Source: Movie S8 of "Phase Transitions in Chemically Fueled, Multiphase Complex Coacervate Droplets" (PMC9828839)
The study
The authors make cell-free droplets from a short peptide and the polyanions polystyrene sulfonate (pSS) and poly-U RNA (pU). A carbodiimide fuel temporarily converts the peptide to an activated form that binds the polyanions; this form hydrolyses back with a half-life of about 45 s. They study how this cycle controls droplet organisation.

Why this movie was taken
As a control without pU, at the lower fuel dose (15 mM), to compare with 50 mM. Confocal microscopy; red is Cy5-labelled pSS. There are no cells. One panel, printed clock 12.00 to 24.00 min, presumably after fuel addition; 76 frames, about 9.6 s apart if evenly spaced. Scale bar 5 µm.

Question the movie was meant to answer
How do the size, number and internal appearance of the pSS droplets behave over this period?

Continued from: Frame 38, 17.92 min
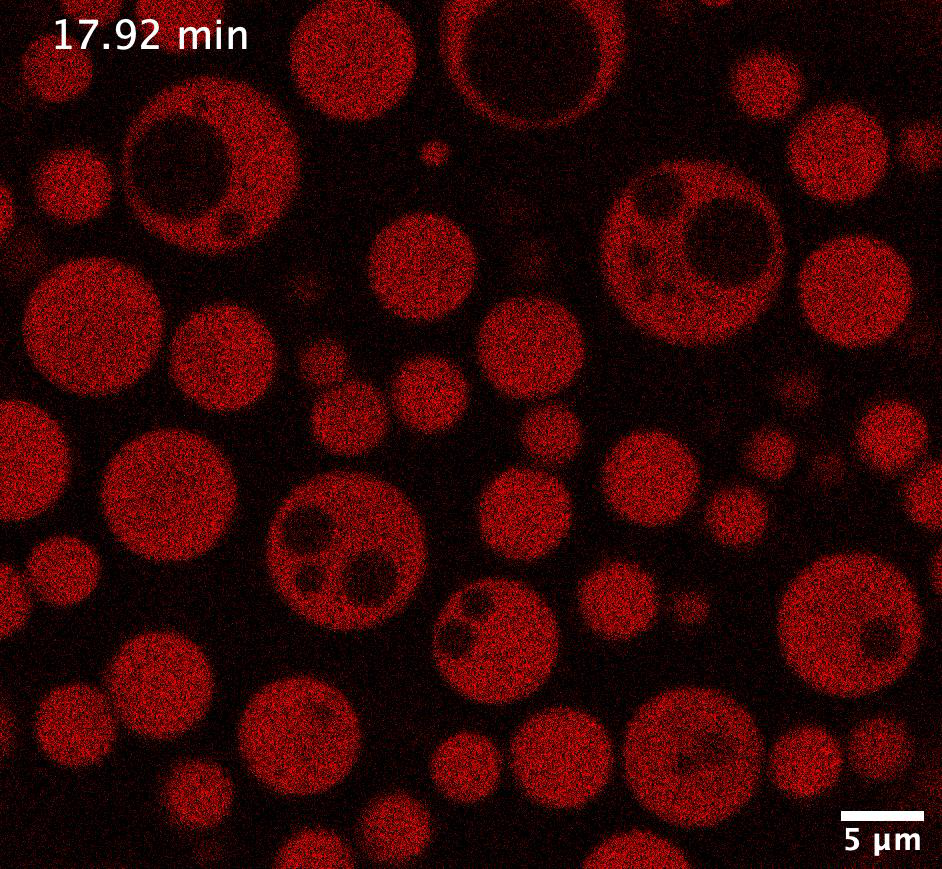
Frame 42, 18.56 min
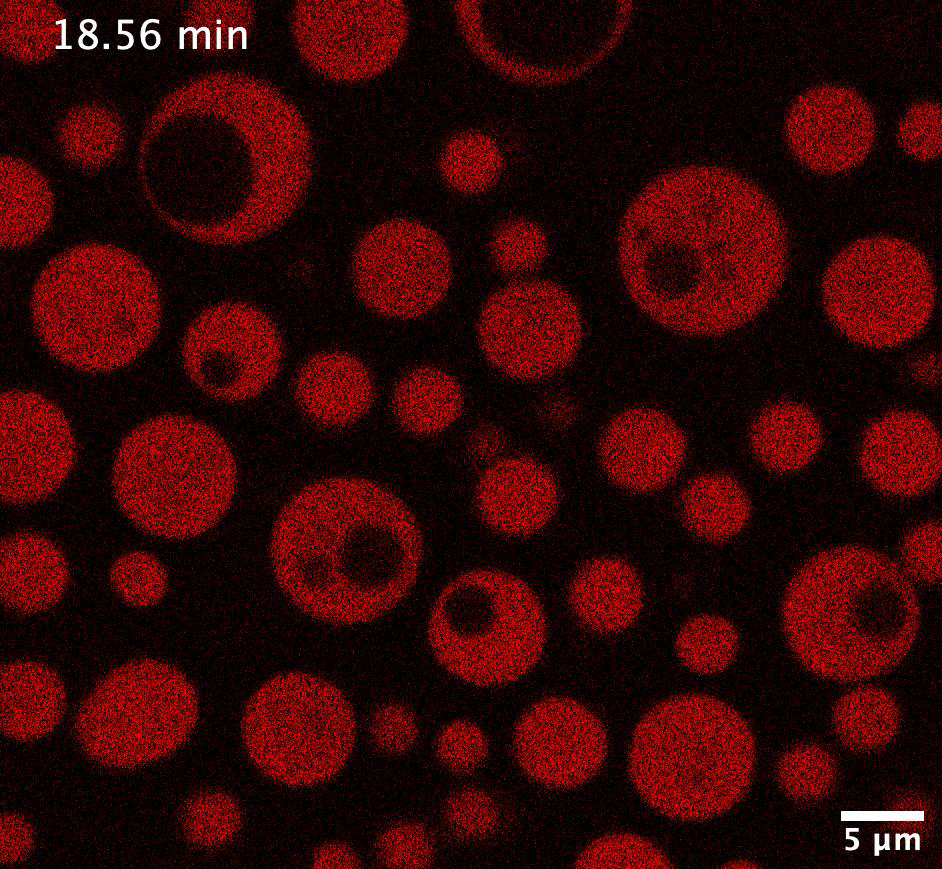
The pSS droplets are now expelling released solution and refilling, as stored vacuoles are lost and new ones form. The right-hand large droplet keeps its 5.4 µm main vacuole and rim neighbour until 18.08 min, then loses both within 10 s. It narrows from about 11 to 10.2 µm by 18.40 min, roughly what expulsion plus ongoing dissolution would give, so this is stronger evidence for rupture than at 17.28 min. A 3.2 µm vacuole is back by 18.40 min, meaning the condensate keeps demixing.

Vacuoles also merge directly. In the 7.5 µm droplet below centre, two rim vacuoles join into an elongated one at 18.08 min that is round 10 s later. The left-hand vacuole grows to about 6.6 µm behind a very thin wall.

A droplet of only 6 µm now develops a clear vacuole, while several larger ones look uniform and two have lost faint spots, so size alone predicts onset poorly. At lower left, a touching pair begins fusing, still liquid.

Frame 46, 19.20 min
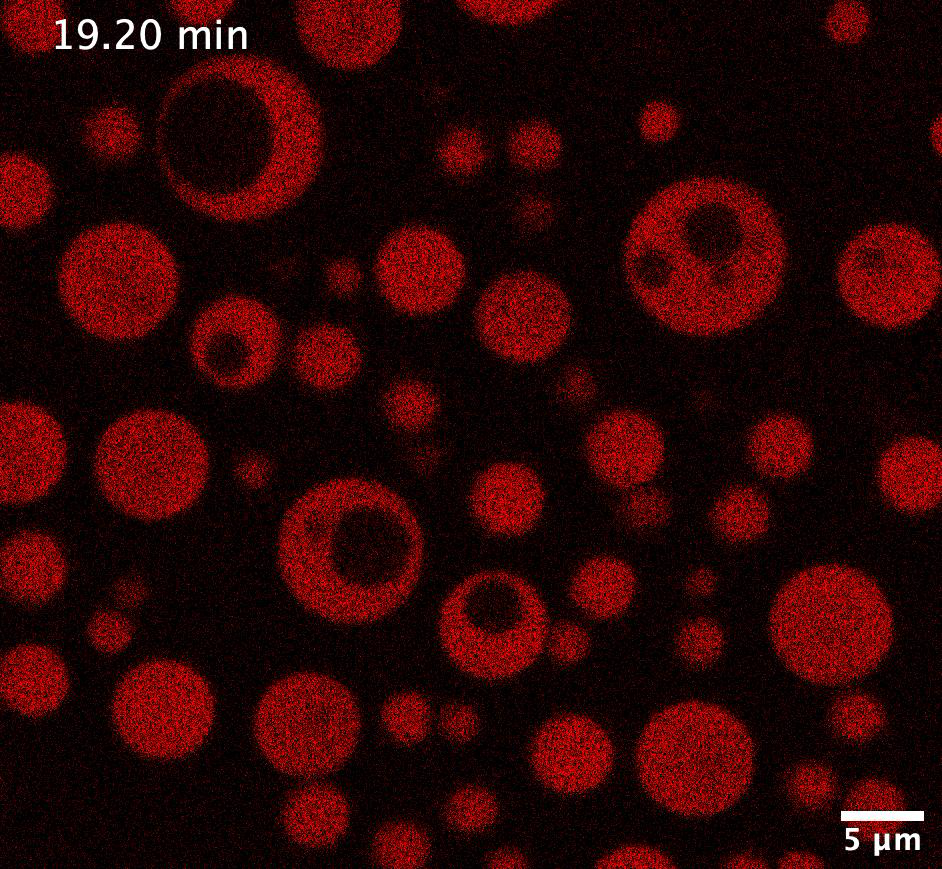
The pSS droplets keep filling vacuoles, and some now lose them in one step. In the uppermost droplet, cut by the field edge, a vacuole of more than 8 µm survives behind a thinning wall until 19.04 min. Ten seconds later the visible part is solid and its rim curves more tightly, as if it had shrunk from about 10.5 to 8 µm. This matches rupture, with surface tension resealing a still-fluid shell into a compact droplet. The lower-right droplet also loses its rim vacuole, between 18.72 and 18.88 min. In the upper-right one, the main vacuole disappears while others form or merge beside it.

The left-hand vacuole reaches about 7 µm, yet its droplet narrows only about 0.25 µm, against 0.5–0.7 µm for many uniform ones. This restores trapped solution as a reason vacuolated droplets shrink less, which I had played down at 17.92 min. If both sections are equatorial, its condensate lost about 17%, near the roughly 20% of a uniform droplet, so activated peptide is probably running down in both alike.

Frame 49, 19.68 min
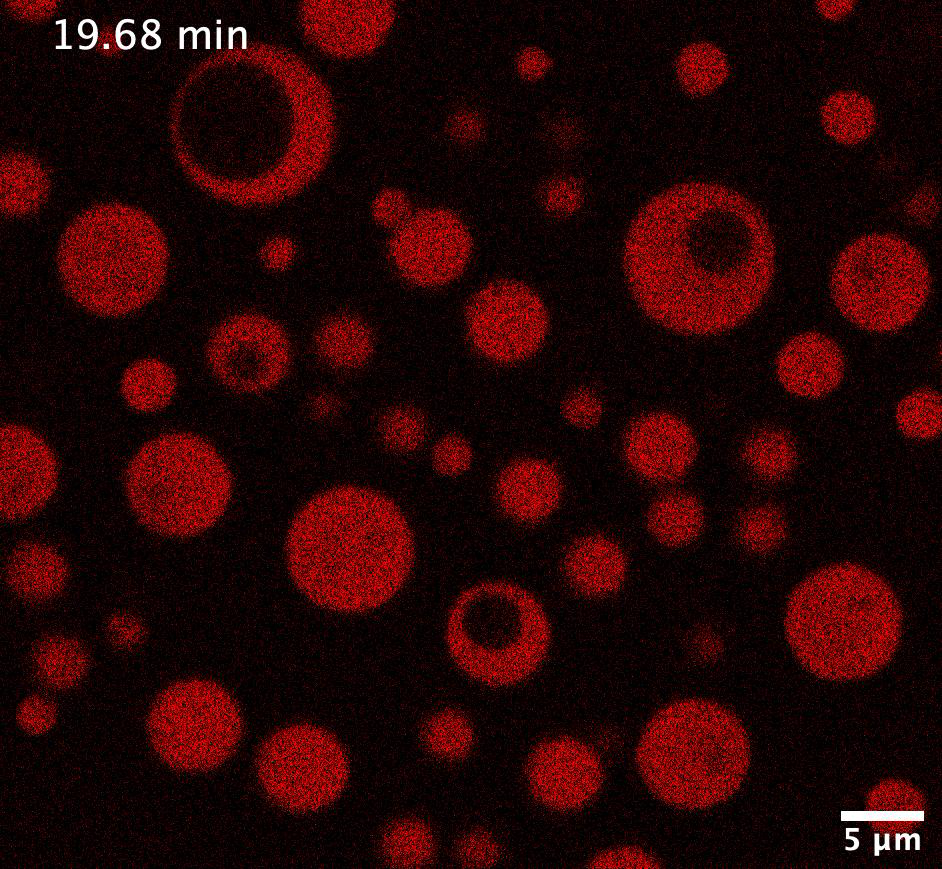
The condensate is discarding stored solution and springing back into compact drops. In the large droplet at lower centre, a 5 µm vacuole survives to 19.36 min and is gone by 19.52 min, as the droplet narrows from about 8.7 to 8 µm. Expulsion alone predicts almost the same final size, making this the clearest evidence yet for rupture and rapid resealing of a liquid shell.

The upper-right droplet loses its smaller vacuole by 19.68 min but keeps the 4 µm one, so vacuoles empty independently. The upper-left vacuole still grows, to about 7.2 µm.

Two dim, apparently uniform droplets brighten within about 10 s. One brightens by about a fifth while narrowing from roughly 6.3 to 5.8 µm, so it probably expelled a vacuole outside the plane or too fine to resolve, which favours hidden vacuoles over the pSS depletion suggested at 16.48 min. The other brightens less and narrows no faster than before, so its dimness is not explained.

Other uniform droplets lose 0.3–0.5 µm of diameter, so dissolution continues. Two small neighbours near the centre apparently fuse.

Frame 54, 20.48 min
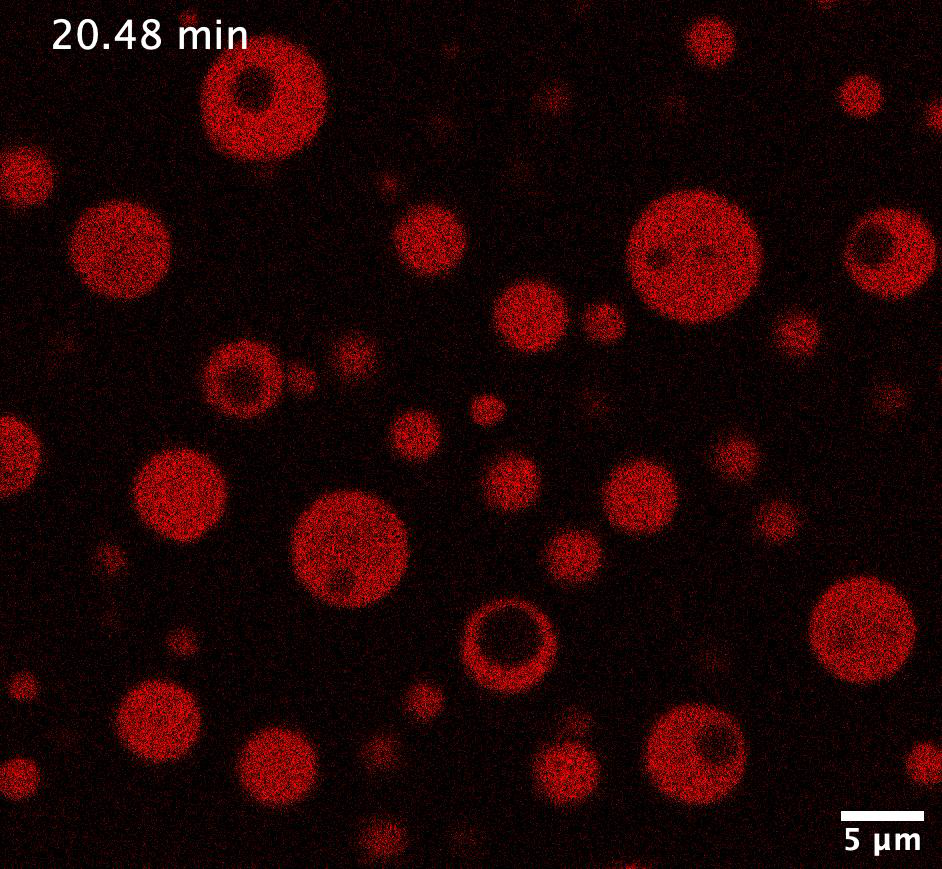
The condensate keeps expelling stored solution and resealing. In the upper-left droplet, a vacuole of just over 7 µm persists behind a very thin wall until 20.16 min; by 20.32 min the droplet has narrowed from about 9.5 to 7.7 µm and holds only a 2.6 µm vacuole. Expulsion predicts about 7.8 µm, so most of the condensate was kept and surface tension rounded the shell within 10 s. The small vacuole could be trapped residue or one previously out of plane.

The upper-right droplet loses its 4 µm vacuole between 19.84 and 20.00 min and narrows from about 9 to 8.3 µm, more than that vacuole alone explains. Two new vacuoles are visible there by 20.32 min, so demixing resumes after emptying.

Vacuoles in four smaller droplets (5.5–7 µm) grow or appear, with the rightmost reaching about 2.5 µm. Uniform droplets narrow by 0.5–0.7 µm, probably as activated peptide keeps running down. Two touching neighbours right of centre fuse within 10 s, so the condensate remains liquid.

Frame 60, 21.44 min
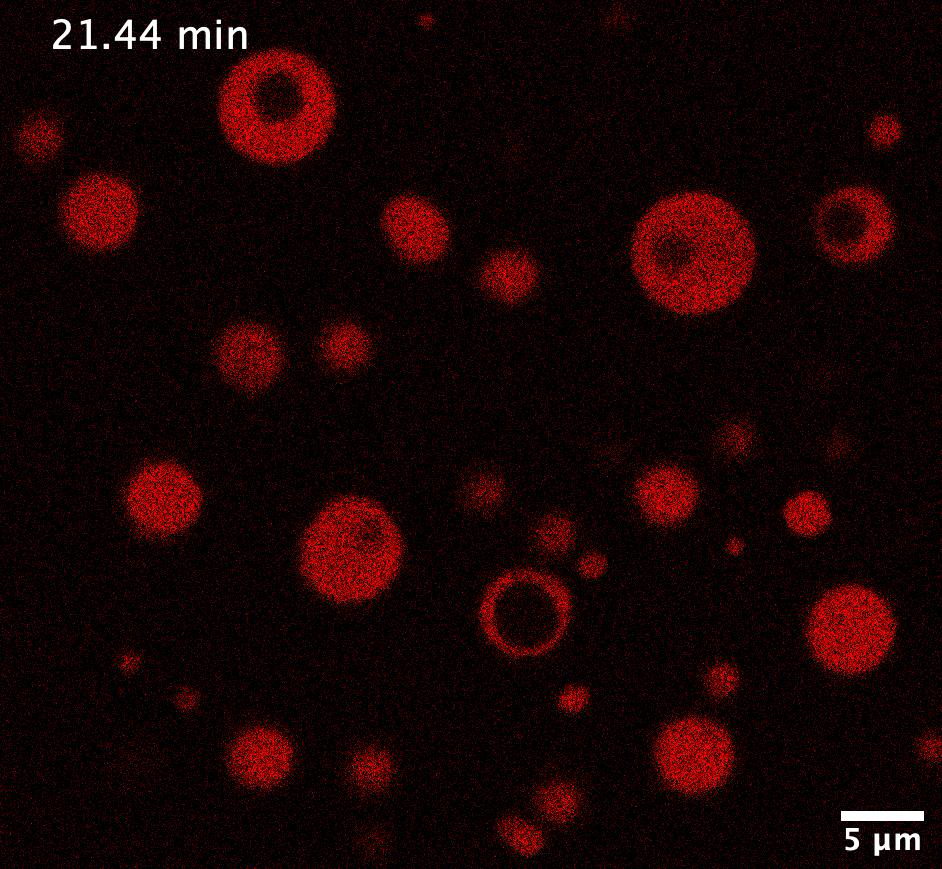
The pSS droplets are emptying and filling side by side while the condensate dissolves. Three of about 6 µm lose their vacuoles in single steps: the lower-right one between 20.64 and 20.80 min, then the right-hand and left-hand ones by 20.96 min. Each narrows by roughly 0.6–0.8 µm in that step, fitting expulsion and resealing. For the lower-right one this is more than its visible vacuole accounts for, so hidden vacuoles may empty too. None of the three visibly refills by 21.44 min.

Others keep filling: the upper-left vacuole grows from about 2.6 to 3 µm as its droplet narrows. The small lower-central droplet becomes a thinner shell, its vacuole widening slightly to about 4 µm as its outer diameter falls only about 0.3 µm, so wall condensate is being lost.

Solid droplets of about 4–5 µm narrow by roughly 0.9–1.2 µm, which would mean about 45–60% of their volume. These droplets are now soft-edged, so the section probably lies off their equator and somewhat exaggerates the loss. Two touching droplets at upper centre fuse by 21.44 min, so the condensate is still liquid. Several others blur out of focus, making counts unreliable.

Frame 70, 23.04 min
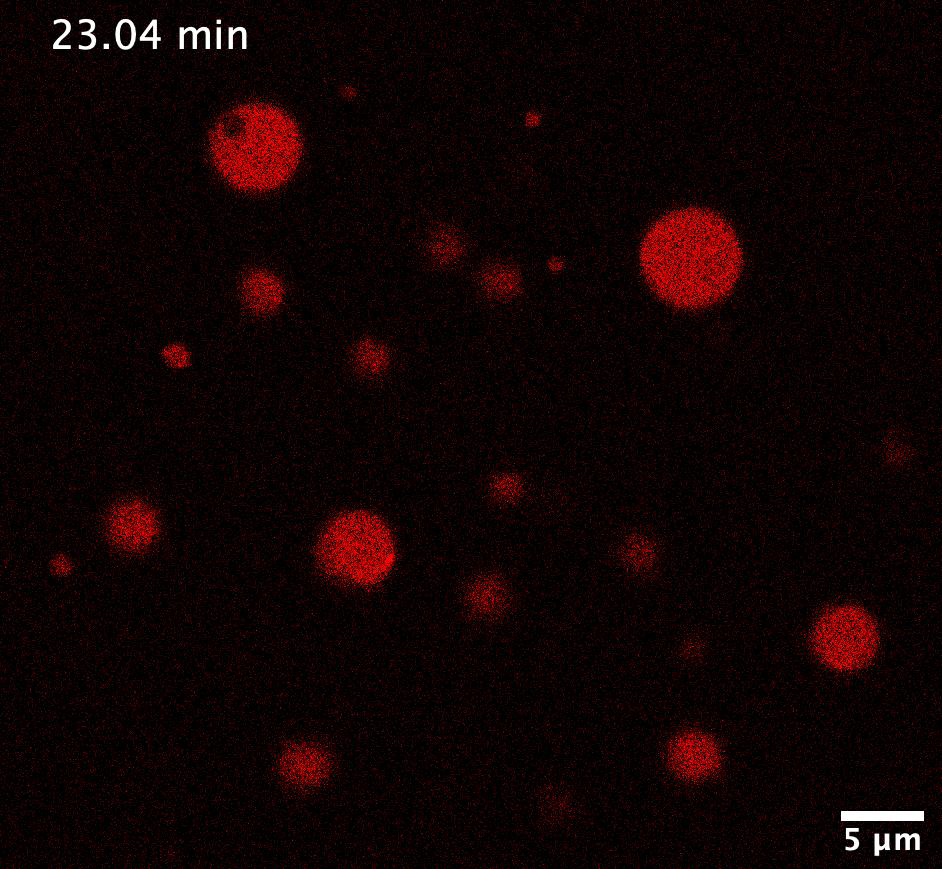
The pSS droplets are returning to solid-looking drops and dissolving fast, as vacuoles are lost more readily than they refill. The lower-central shell resets by 21.76 min, from about 5.3 to 3.8 µm, keeping a vacuole near 1 µm that regrows to about 1.6 µm before the droplet blurs. The upper-left droplet holds a 3.6 µm vacuole at 22.08 min and has lost nearly all of it by 22.24 min. The upper-right one still demixes, its vacuole growing to about 3.6 µm and persisting to 22.88 min before vanishing by 23.04 min. Each narrows somewhat more than the visible vacuole and steady dissolution predict, so hidden vacuoles or some condensate may also be lost. The upper-left remnant slowly enlarges to about 1.3 µm, so demixing has not stopped. The thin shell at the right edge instead fades out with its vacuole still open, probably leaving the plane.

Solid droplets lose roughly 0.65–1.1 µm per minute; those of 4.5–5 µm thereby lose about 60–75% of their volume, somewhat exaggerated if the section lies off their equator. The larger survivors become brighter, so the remaining condensate is not growing dilute. One 4 µm droplet near the upper left vanishes too quickly for this rate and probably drifted out of plane.

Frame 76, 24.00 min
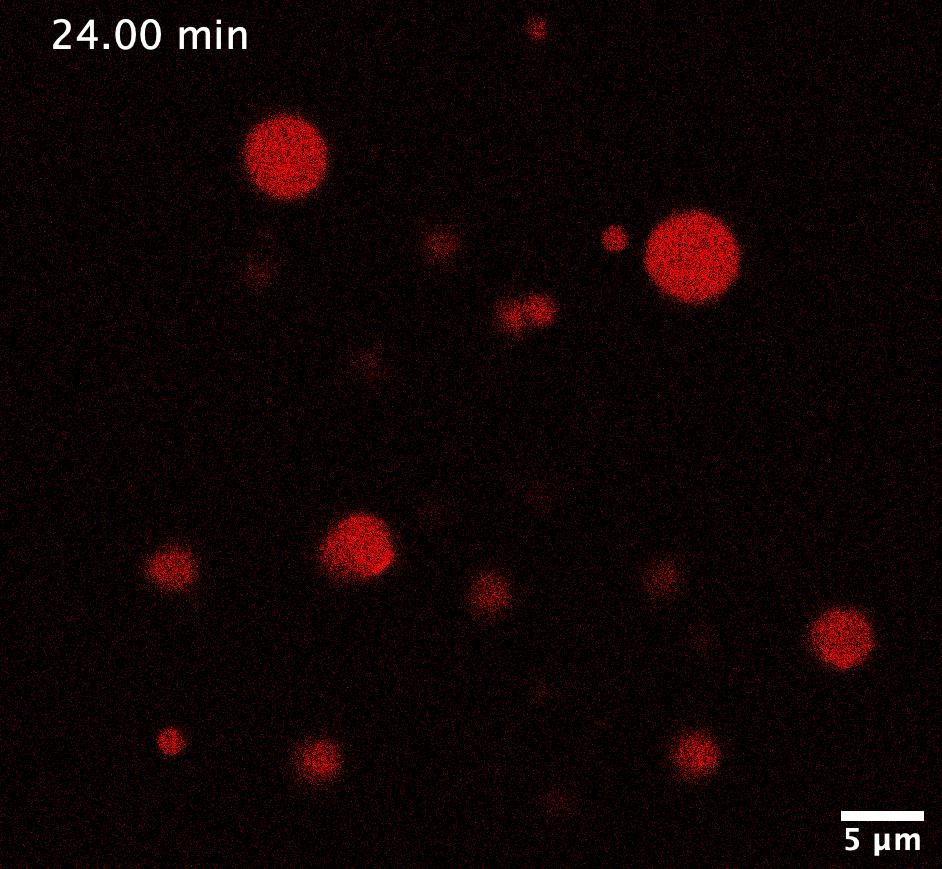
The pSS droplets are losing material more slowly, and no internal demixing remains visible in this plane. The upper-left droplet loses its last vacuole by 23.20 min and shows none again, and no other in-focus droplet shows one by 24 min. In-focus droplets narrow by about 0.25–0.6 µm in 0.96 min (the upper-right one from 6.1 to 5.6 µm), against 0.65–1.1 µm per minute before. A section drifting off the equators of shrinking droplets would give the opposite trend, so the slowing is probably real.

Probably activated peptide is now lost more gently, so released solution escapes outward instead of demixing inside. Unactivated peptide binds pSS weakly in a related system [PMC10582082] and may help hold what remains. Small size should help too, but droplets near 6 µm formed vacuoles earlier, so size alone does not explain it. The large survivors are the brightest yet, so the remaining condensate still holds concentrated pSS; dissolution is incomplete when the movie ends.

The lower-central droplet keeps a brighter flank for the whole minute, perhaps a small droplet overlapping at another height rather than slow fusion. Two small droplets touch at upper centre, but the movie ends before any fusion. Other small droplets fade and reappear, indicating vertical drift as well as dissolution.

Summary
This cell-free system mimics a membraneless organelle: fuel activates a peptide, which condenses pSS into liquid droplets, and hydrolysis reverses this. At 12 min, pSS filled uniform droplets up to about 14 µm across. Repeated fusion followed by rounding within about 10 s showed that the condensate was liquid and remained so.

From about 13.3 min the largest droplets demixed internally, forming pSS-poor vacuoles; by 18.56 min one of about 6 µm had done so. Vacuoles merged and grew to 7-8 µm, leaving thin shells. From about 16.5 min vacuoles vanished within one frame interval. The early losses (16.48, 17.28 min) brought no step in width and may be changes of section, but from 18.2 min many came with a sudden narrowing of about the lost volume, and new vacuoles formed in some droplets. This is best read as rupture, expulsion and resealing, which is known from related peptide–pSS droplets as fuel runs low [PMC10582082].

All the while the condensate dissolved, at roughly 1 µm of diameter per minute over 20.5-23 min, then at about half that rate. No vacuoles were visible from 23.20 min, and at 24 min a few compact pSS droplets of about 3.5-5.6 µm remained. Probably activated peptide was running down as fuel faded, but neither was measured.

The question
The movie answers clearly for size and internal appearance, and partly for number. Droplets shrink throughout: the largest section falls from 14 µm (12.00 min) to under 6 µm (24.00 min). Edge sharpness suggests the droplets rest on a floor, so sections understate the largest early droplets and overstate shrinkage of the smallest late ones. Interiors go from uniform (12.00) to several vacuoles (16.16), then one or a few large ones (17.92, 19.68), and back to uniform (24.00). Droplets wider than 2.5 µm first rise in this plane, from about 30 to 45-50 around 16-18.5 min despite fusion, as small ones come into view, then fall to four at 24 min. The area they fill stays near half until about 16.8 min and ends near 3%. Fusion, dissolution and drift out of focus all contribute, and one section cannot separate them. So without RNA, pSS droplets at this presumed fuel dose still form transient vacuoles. Droplet formation, complete dissolution and the 50 mM comparison lie outside this movie.

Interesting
1. Droplets fill, empty and refill. The droplet at upper right lost its vacuoles and formed new ones repeatedly between 17 and 23 min, which could mean that demixing outpaces escape until a thin wall breaks. Rupture is likely, though unproven here. Fast volumetric imaging with a soluble dye outside would test whether the contents are exchanged.

2. Size alone does not set vacuole onset. Large droplets started first, as in related droplets [PMC10582082], but later a 6 µm droplet had a vacuole while larger ones looked uniform. Each droplet's fusion history or peptide content may matter. I am moderately sure, since hidden vacuoles could mislead. Microfluidic droplets of known size, imaged in full, would test it.

3. Surviving condensate grows brighter. Among droplets of the same size (5-7.5 µm), Cy5-pSS signal is nearly steady until about 18.5 min, then rises to about 40% above its 12 min level by 24 min. Peptide may leave faster than pSS, concentrating the polymer. I am sure of the rise but unsure of its cause, because fewer droplets now scatter or absorb light and Cy5 quenching may change. Labelling peptide and pSS together, with calibrated intensity or lifetime, would test it.

